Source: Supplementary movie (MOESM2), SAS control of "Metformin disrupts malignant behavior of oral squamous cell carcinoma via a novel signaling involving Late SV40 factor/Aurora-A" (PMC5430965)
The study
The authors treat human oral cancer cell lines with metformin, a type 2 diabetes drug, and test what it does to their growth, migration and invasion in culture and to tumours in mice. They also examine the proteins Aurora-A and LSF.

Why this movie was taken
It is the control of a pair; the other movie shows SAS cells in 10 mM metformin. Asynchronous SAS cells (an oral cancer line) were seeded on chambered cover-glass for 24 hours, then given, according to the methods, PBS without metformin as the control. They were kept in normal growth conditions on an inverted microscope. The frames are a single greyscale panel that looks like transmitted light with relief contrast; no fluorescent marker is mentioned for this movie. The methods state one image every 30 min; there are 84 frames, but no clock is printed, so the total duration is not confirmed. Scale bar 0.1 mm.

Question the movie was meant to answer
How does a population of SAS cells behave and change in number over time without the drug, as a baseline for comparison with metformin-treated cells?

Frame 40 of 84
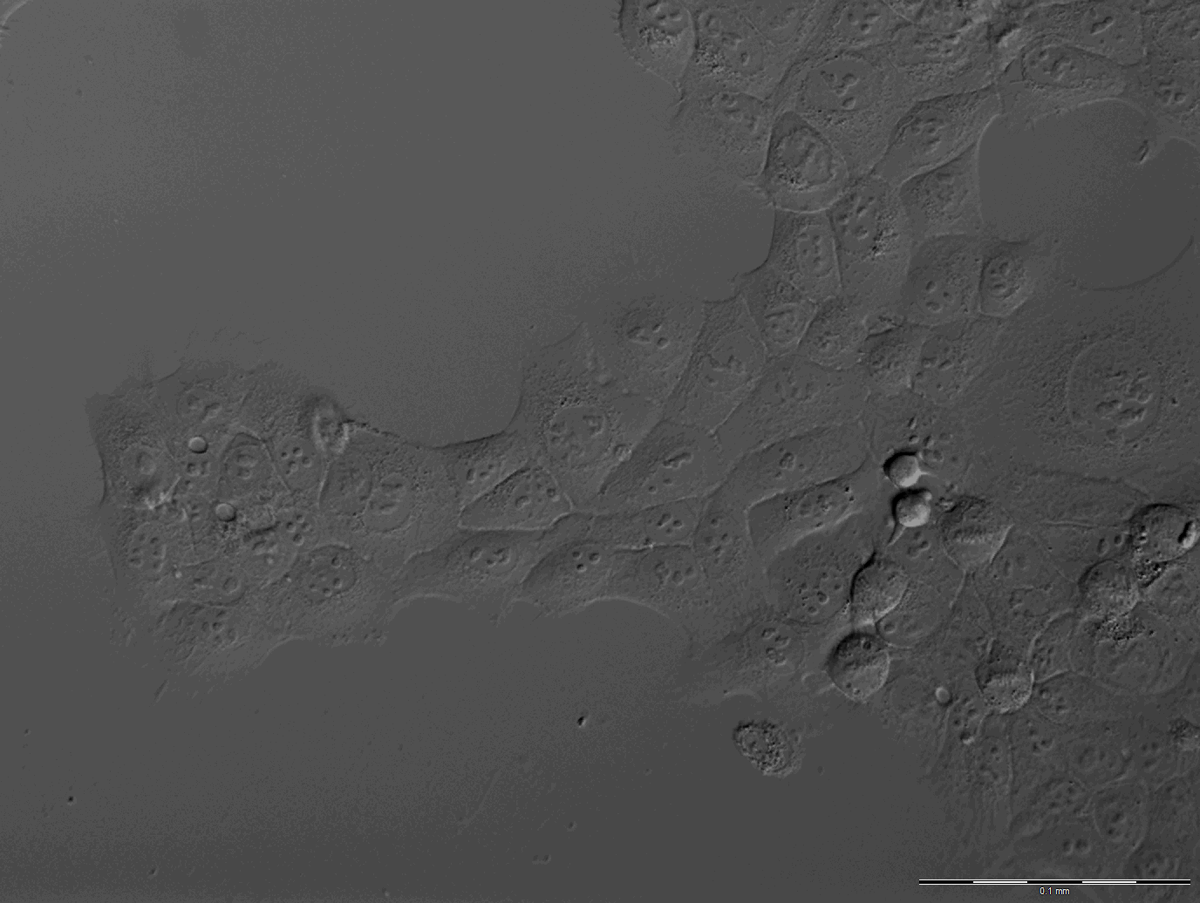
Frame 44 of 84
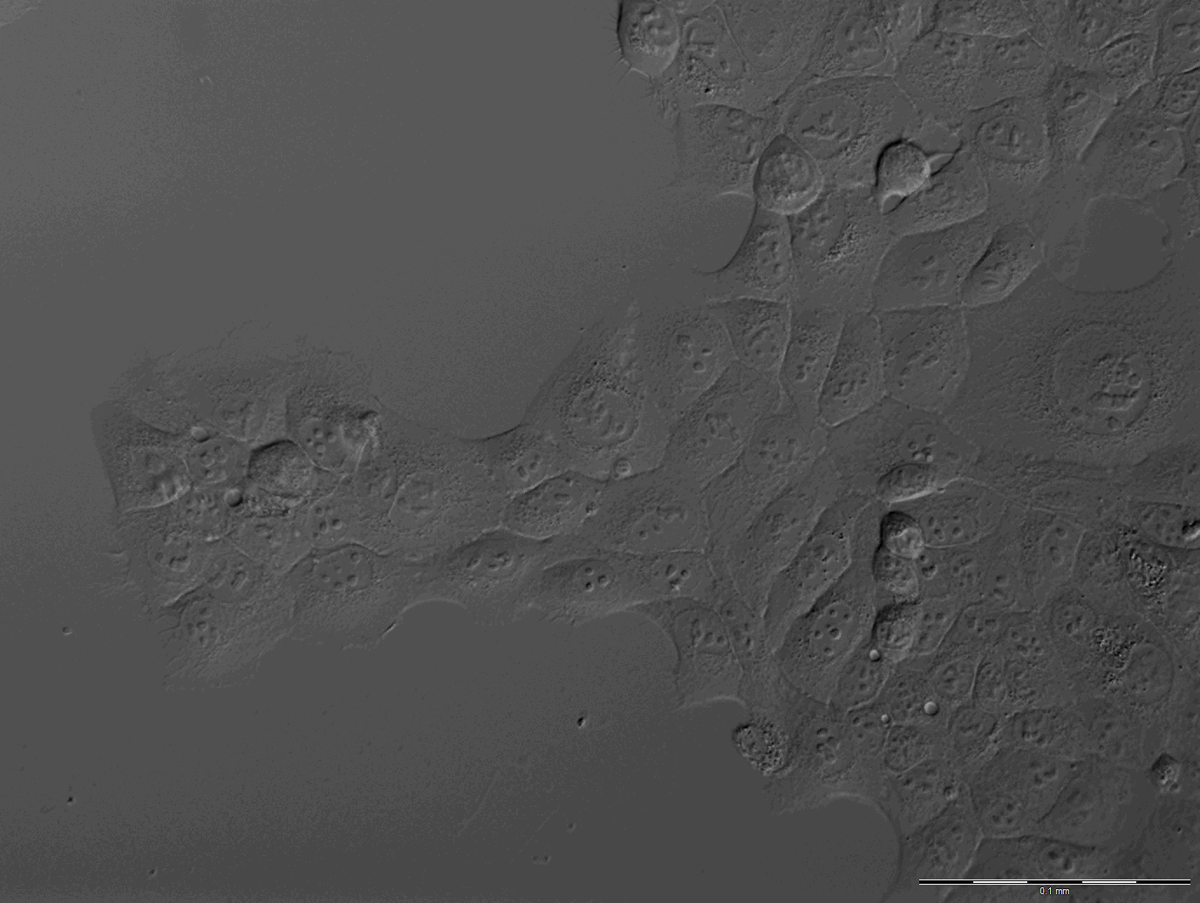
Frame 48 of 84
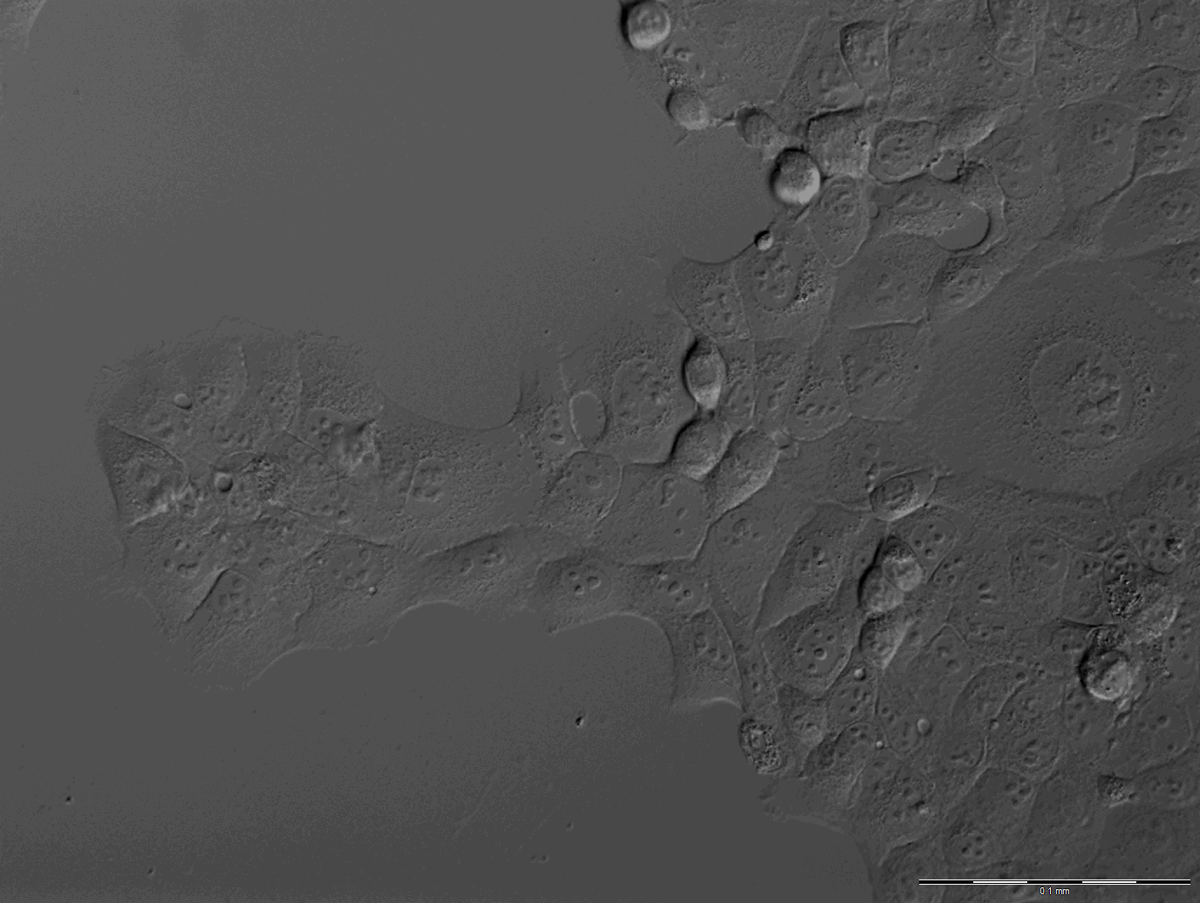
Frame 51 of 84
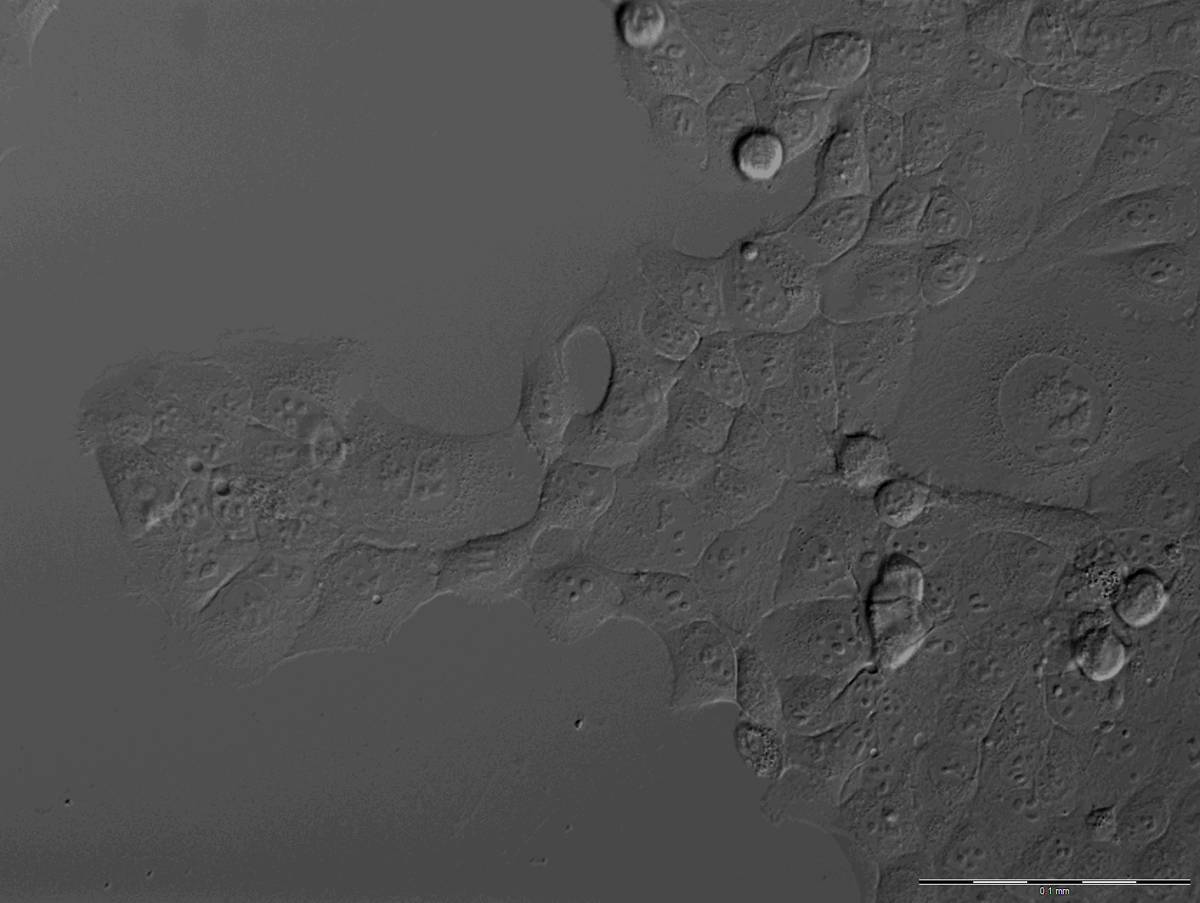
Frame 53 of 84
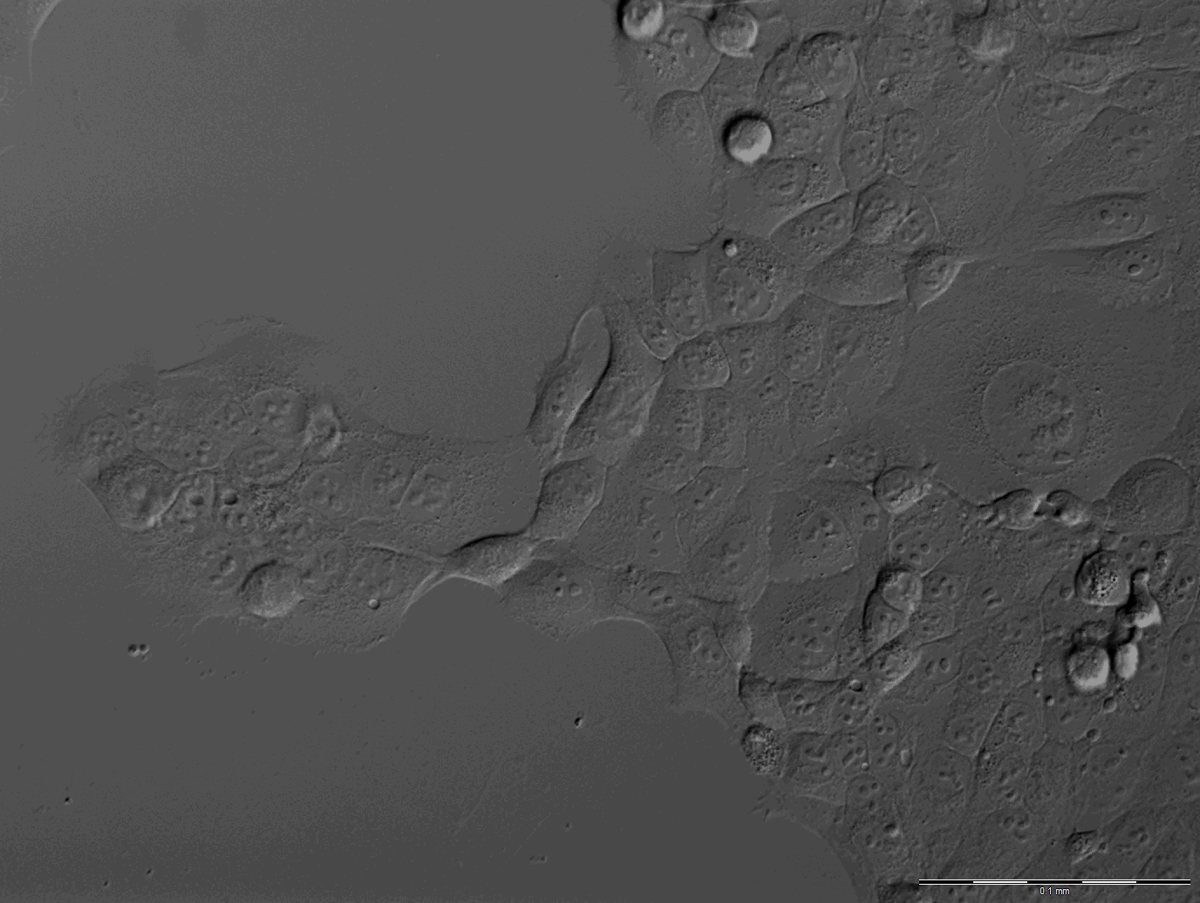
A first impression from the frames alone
A giant cell, undivided for about 14 h, completes a slow bipolar division. In the frames, a very broad cell with a nucleus roughly twice the usual width stays flat from about frame 38 to 65. By frame 67 it has collapsed. It becomes a near-sphere about 33 µm across at frames 69-71, is notched at 72 and is two similar daughters at 73. Collapse to separation takes about 3 h at the stated interval, against about 1 h or less for many neighbours. Extra centrosomes in polyploid cells often give multipolar division, so a two-way cleavage is worth noting. Inference: the cell is polyploid with clustered or normal centrosomes, and large-celled members still add to an untreated SAS population. It also matters for the metformin comparison, because one such cell lengthens the mean mitotic time of the control.

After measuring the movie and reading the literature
Giant cancer cell divides; daughters' nuclei look fragmented
In an untreated oral-cancer culture, one giant cell (1 cell, 1 movie) rounds up, takes longer than the other divisions scored, and splits into two cells that both show a lobed nucleus with several small nucleus-like bodies beside it; whether its chromosomes were wrongly shared out was not tested, because DNA was not labelled.

No DNA or spindle label exists in this movie, so ploidy, micronuclei and centrosomes stay inferred, and the case is one cell in one movie.

A very large flat cell lies in the right half of the untreated SAS sheet. Its nucleus is visible from frames 30-33, smooth and single, about 36 x 41 µm at frame 44, some three times the area of a few neighbours' nuclei. No small bodies lie beside it at frames 44 or 60. It collapses between 66 and 67, is rounded by 68, notched at 72 and two cells at 73. By one rim profile it is 28-29 µm across, against 15-17 µm for three ordinary cells, four to seven times the volume.

Its six intervals from rounding to two cells are the longest of about sixteen divisions scored by eye; most take one to three, and a moderately large cell takes five. Size alone does not explain this: two other large rounded cells took three and two intervals. The hours are insecure. Fig. 1D panels labelled 7.5, 15 and 24 h match frames 16, 46 and 71, which fit no single interval; two to three hours is the honest range.

The first reader stopped at frame 73. From frame 76 to the end, both daughters show a lobed nucleus and roughly six to nine small round bodies, many with a nucleolus-like dot. Both daughters of the other slow cell have one round nucleus; ordinary daughters were not systematically counted. The two-way cleavage is seen. The likeliest reading is that chromosomes were badly shared out, so 'bipolar with clustered or normal centrosomes' is at best half right. Late clustering with lagging chromosomes, multipolar segregation with one furrow, premature exit, or nuclear envelopes reforming in pieces around correctly shared chromosomes cannot be told apart here.

Nothing in principle is new. The nearest opened paper shows colorectal cancer cells dividing two ways with lagging chromosomes after pole coalescence; giant ovarian-cancer cells with lengthening divisions and micronuclei are also described, as is the fate of first mitoses after genome doubling. What remains is one more example, in SAS. The source paper shows the sphere in Fig. 1D without comment, and the passages read report no mitotic times, so the suggested effect on its metformin comparison does not arise. No comparable giant was seen in sampled metformin frames, which cannot show absence. The movie ends eleven frames after cleavage, so continued proliferation of the daughters is untested. DNA and centrin labels at short intervals, over many cells, would decide.

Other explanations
(1) Small bodies are vacuoles or other non-nuclear structures: for, no DNA label and relief contrast only; against, nucleolus-like dots and unlike the refractile granules beside them; about 10%. (2) Chromosomes were shared correctly but nuclear envelopes reformed in separate pieces: for, would give the same picture and could resolve after frame 84; against, still separate 11 frames after cleavage; about 10%. (3) Clean, orderly bipolar division with normal nuclei (first reader's picture): for, one furrow and similar-sized cells; against, both daughters' nuclei; about 5%. Within mis-segregation, not separable here: late centrosome clustering with lagging chromosomes; multipolar segregation with a single furrow; premature exit from mitosis. (4) Hidden third daughter: none appears in 73-84; about 3%. (5) Normal DNA content in a merely large cell: for, size is not ploidy; against, nucleus and rounded volume both large; about 20% against the polyploid claim. (6) Delay is partly the long collapse of a very flat cell: about 20% as contributor; against, already rounded by 68.

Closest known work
Nearest opened: PMC2719800, colorectal cancer cells whose multipolar prometaphases nearly all divide two ways, with lagging chromosomes and extra time in mitosis. Same: two-way cleavage, probable mis-segregation, delay. Differs: labelled spindles, other tissue, not giant cells. PMC9957731 (opened): ovarian-cancer giant cells with endomitosis lengthening from 2.0 to 7 h and micronuclei; mostly incomplete divisions. PMC13267767 (opened): first mitosis after induced genome doubling, bipolar or multipolar, and lineage survival. PMC4808040 (opened): diploid and tetraploid time-lapse; nothing on duration in passages read. Abstract only: PMC2376110 (head and neck tumour lines with multipolar mitoses and bridges), PMC6422193 (Aurora-A and pole clustering). What is left as new: only one more example, in an untreated SAS cell; 6 searches found no report of it.

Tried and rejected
Automatic blob linking to score mitoses merged neighbouring cells; durations were scored by eye. Automatic matching of Fig. 1D to frames impossible, figure files not in the sandbox. Some comparison crops in checks missed their cells (frame 76 large cell; frame 41), so daughters of the other large left-colony cell were not resolved and are not counted. Drift, splice and brightness artefacts rejected. Third daughter sought, not found. A simple size-duration rule was considered and not supported (2 large cells at 2-3 intervals). The claim about the control's mean mitotic time is moot: no mitotic time was found reported in the source passages read.

